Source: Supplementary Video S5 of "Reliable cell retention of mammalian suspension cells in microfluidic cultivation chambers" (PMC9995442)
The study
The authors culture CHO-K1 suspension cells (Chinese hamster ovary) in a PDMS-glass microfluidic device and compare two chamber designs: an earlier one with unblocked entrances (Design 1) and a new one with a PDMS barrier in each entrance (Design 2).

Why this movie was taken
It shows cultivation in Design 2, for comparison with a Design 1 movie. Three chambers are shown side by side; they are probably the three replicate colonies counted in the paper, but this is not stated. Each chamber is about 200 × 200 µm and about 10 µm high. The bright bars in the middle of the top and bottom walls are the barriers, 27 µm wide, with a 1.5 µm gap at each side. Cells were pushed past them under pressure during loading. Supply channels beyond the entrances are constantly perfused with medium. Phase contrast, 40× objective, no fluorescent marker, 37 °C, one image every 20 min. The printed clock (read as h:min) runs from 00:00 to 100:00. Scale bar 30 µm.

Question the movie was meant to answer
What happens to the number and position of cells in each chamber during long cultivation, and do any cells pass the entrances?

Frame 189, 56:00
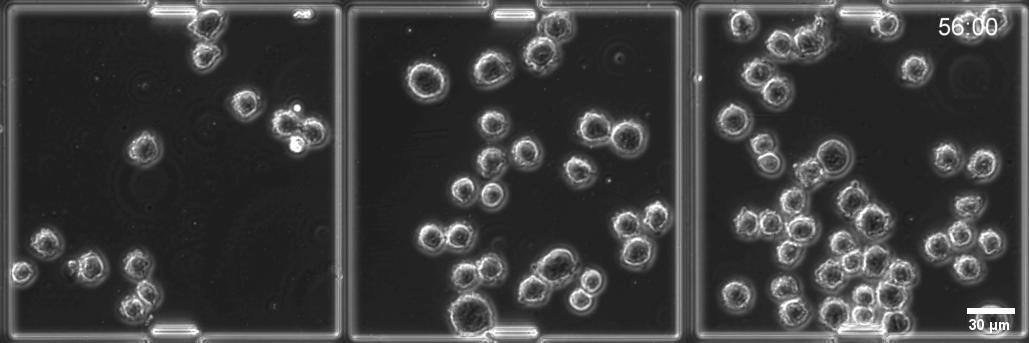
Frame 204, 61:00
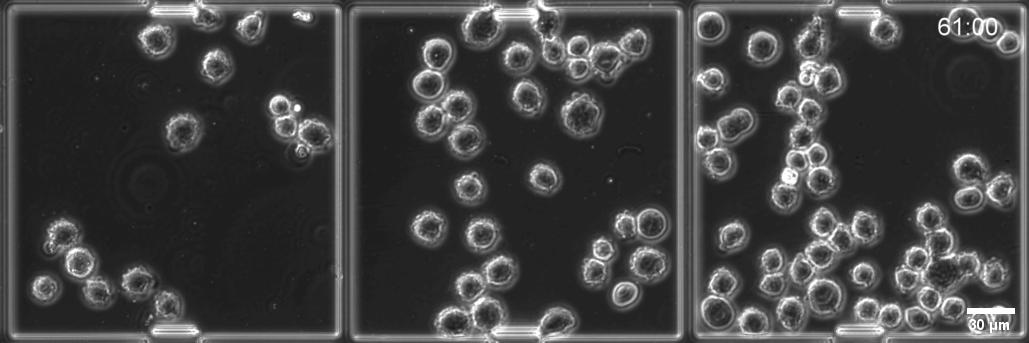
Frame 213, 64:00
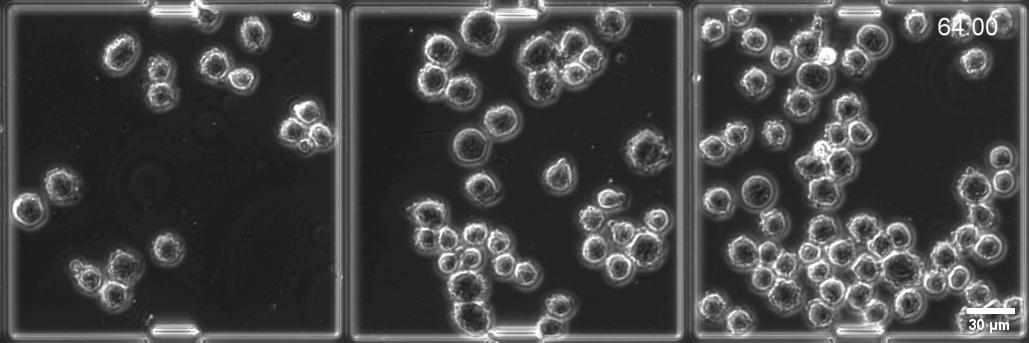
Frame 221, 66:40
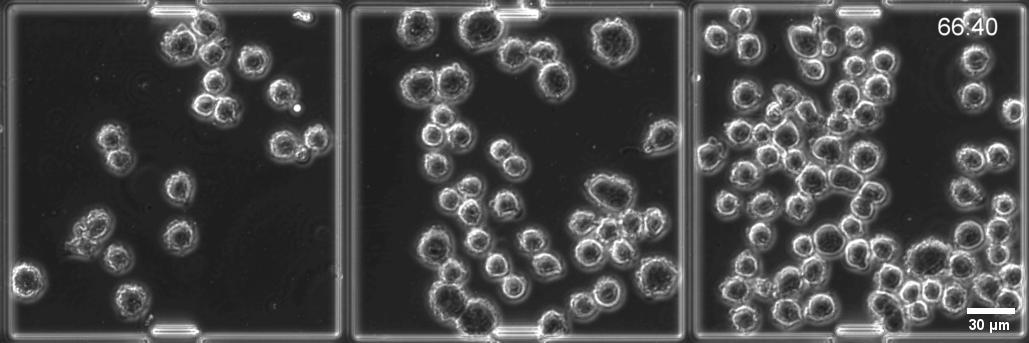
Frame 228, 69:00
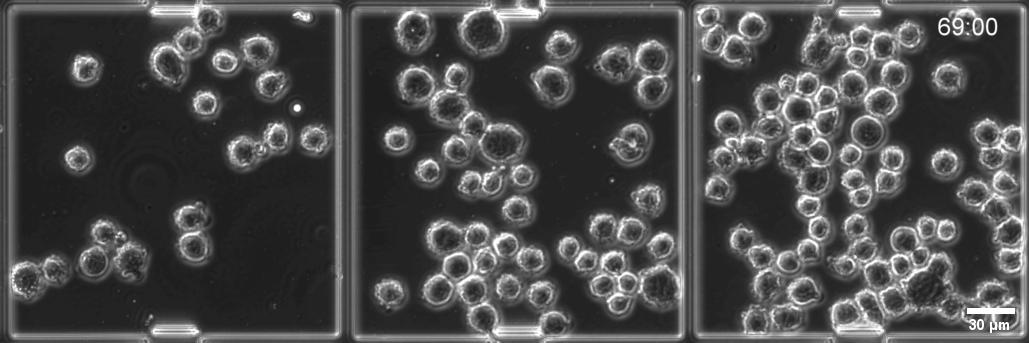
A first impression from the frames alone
Giant cells look over-represented in one colony, so large size may be inherited within a lineage. From about 54:00 the middle chamber contains many oversized cells, more as a share of its colony than the right chamber does. Several of its giants divide into large daughters rather than normal ones. In the right chamber the giant that divided by 80:40 also leaves large cells, and large cells lie near that site at 82:40 and 85:40 (identity across gaps inferred). In the middle colony, one founder also stayed undivided and grew until 15:40. This could mean a heritable polyploid or size-control variant from one founder, rather than independent random errors. Chambers differ little otherwise, but three colonies cannot separate clone from chance.

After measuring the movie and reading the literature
Early giant cells follow separate failed divisions
In one colony of hamster cells, all four early oversized cells that could be traced came from separate cells that rounded up to divide but stayed single, and three of three followed further split about 12 hours later into large daughters, so large size was passed on after a failure rather than from one founder.

The first reader saw that the middle colony is rich in oversized cells and asked whether one founder carried a heritable large-size trait. The excess is real but temporary. At frames 210-230, 18-21% of detected middle-chamber cells were at least 18 µm across, against 1-8% in the right chamber. At frame 190 and again at frame 250 the two were close, and crowding makes the late counts unreliable.

The lineage idea needs changing. The middle chamber had two founders. The slow one, A, divided at 15:40 as reported, and its daughters then divided into ordinary-looking cells. The giants start later, at visible accidents. Four of four early giants that I traced rounded up smoothly, as for mitosis, then deformed and remained one cell. Two descend from founder B, in different branches, and one from founder A; the fourth could not be assigned. The path of the founder-A giant depends on elimination in crowded frames. The failing cells were no larger at mitosis than most that divided. A founder-wide variant is therefore unlikely, although three assignable giants are few.

What looks inherited is the consequence. Three of three giants followed divided in two 11-12 h after the failure, into daughters of 14-18 µm, against 8-11 µm for most ordinary newborns. One such daughter was followed back to giant size. Doubled DNA would explain this but there is no DNA marker, and the cause of failure is untested.

The route is not confined to this colony. In the right chamber two separated sisters merged again into one large cell, and in the Design 1 movie a pair did the same, then grew and divided. The entrance barrier is therefore not required. The 10 µm roof, lower than a mitotic cell is wide, may contribute; confined HeLa cells also divide abnormally and re-fuse. No unconfined control exists here. One right-chamber cell became large with no failure seen in the frames checked, so failure is not shown to be the only route. A hand tally of about 4 failures in 18 mitoses against 1 in 21 (p = 0.16) does not show that the colonies differ.

The parts of the paper I read do not mention giants. Fig. 4 shows unexplained doubling times of 25-31 h in two Design 2 boxes. The traced giants took 23-25 h from birth to a completed division, so skipped divisions may feed that tail. This is a new case of a known kind, and a caution for single-cell growth statistics.

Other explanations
(a) Large-size variant carried by one founder: for it, colony-level enrichment at 210-230; against it, the 3 assignable giants split 2 B : 1 A and the slow founder's daughters divided normally. 0.05; a weaker inherited tendency to fail is not excluded.
(b) The middle colony fails more often: hand tally about 4 of 18 mitoses vs about 1 of 21 in the right, Fisher p = 0.16. The right tally is incomplete (about 20 divisions seen where the cell count implies 24-29). Not distinguishable from chance. 0.25 as an added factor.
(c) Confinement under a 10-µm roof causes failures: mitotic cells are wider than the roof is high, giants occur in both designs, and confinement disturbs division in HeLa cells. No control at another height here. 0.4 as a cause, compatible with the main explanation.
(d) Fusion: in the right chamber (139-143) and in Design 1 (87-90) two just-separated sisters merged again, so sister re-fusion is a second route. Fusion of unrelated neighbours was not seen in the four middle giants. 0.1 for those four; open for late ones.
(e) Slow growth without failure: one right-chamber example. 0.1 for the early middle giants, higher for moderately large cells.
(f) Detector or flattening artefact: affects dense counts, not the traced giants, which are plain to the eye. 0.02.

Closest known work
PMC3382600 (opened by keyword passages): nearest. HeLa cells confined to 3 or 7 µm in a perfused device show more multi-daughter and unequal divisions, and daughters sometimes re-fuse. Same: confinement, abnormal division, re-fusion. Differs: here CHO suspension cells under about 10 µm, single-cell outcomes of mitosis, and giants that later divide in two with an 11-12 h interval. In the passages I saw, it does not follow that outcome.
PMC6721694 (search result only): heat-stressed cancer cells become polyploid by slippage, cytokinesis failure and fusion. Same routes; different trigger and multipolar outcome.
PMC9957731 (search result only): tracked polyploid giant cancer cells. Different cells and division modes.
PMC8554123 (search result only): CHO-K1 microfluidic growth; may mention giants, not read.
PMC9995442 (source, opened): the movies, without this result.
Left as new: the lineage origin and timing in these CHO colonies, and the possible link to the long doubling times.

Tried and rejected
Threshold-plus-watershed segmentation included halos and failed in clumps. Automatic tracking gave 430 fragments; lineages were read by eye with its labels as a guide. Ring detection took gaps for giants; the texture filter helped only partly. A suspected fifth abort at 176-178 was dropped: that mitosis divided and the large neighbour had not rounded up there. The mitosis detector missed known mitoses and flagged interphase cells, so the 4/18 and 1/21 tallies are by hand. My earlier wording that the excess runs from about 43 h was dropped: giants 2-4 had not yet failed or had only just done so, and mitotic cells inflate that count.

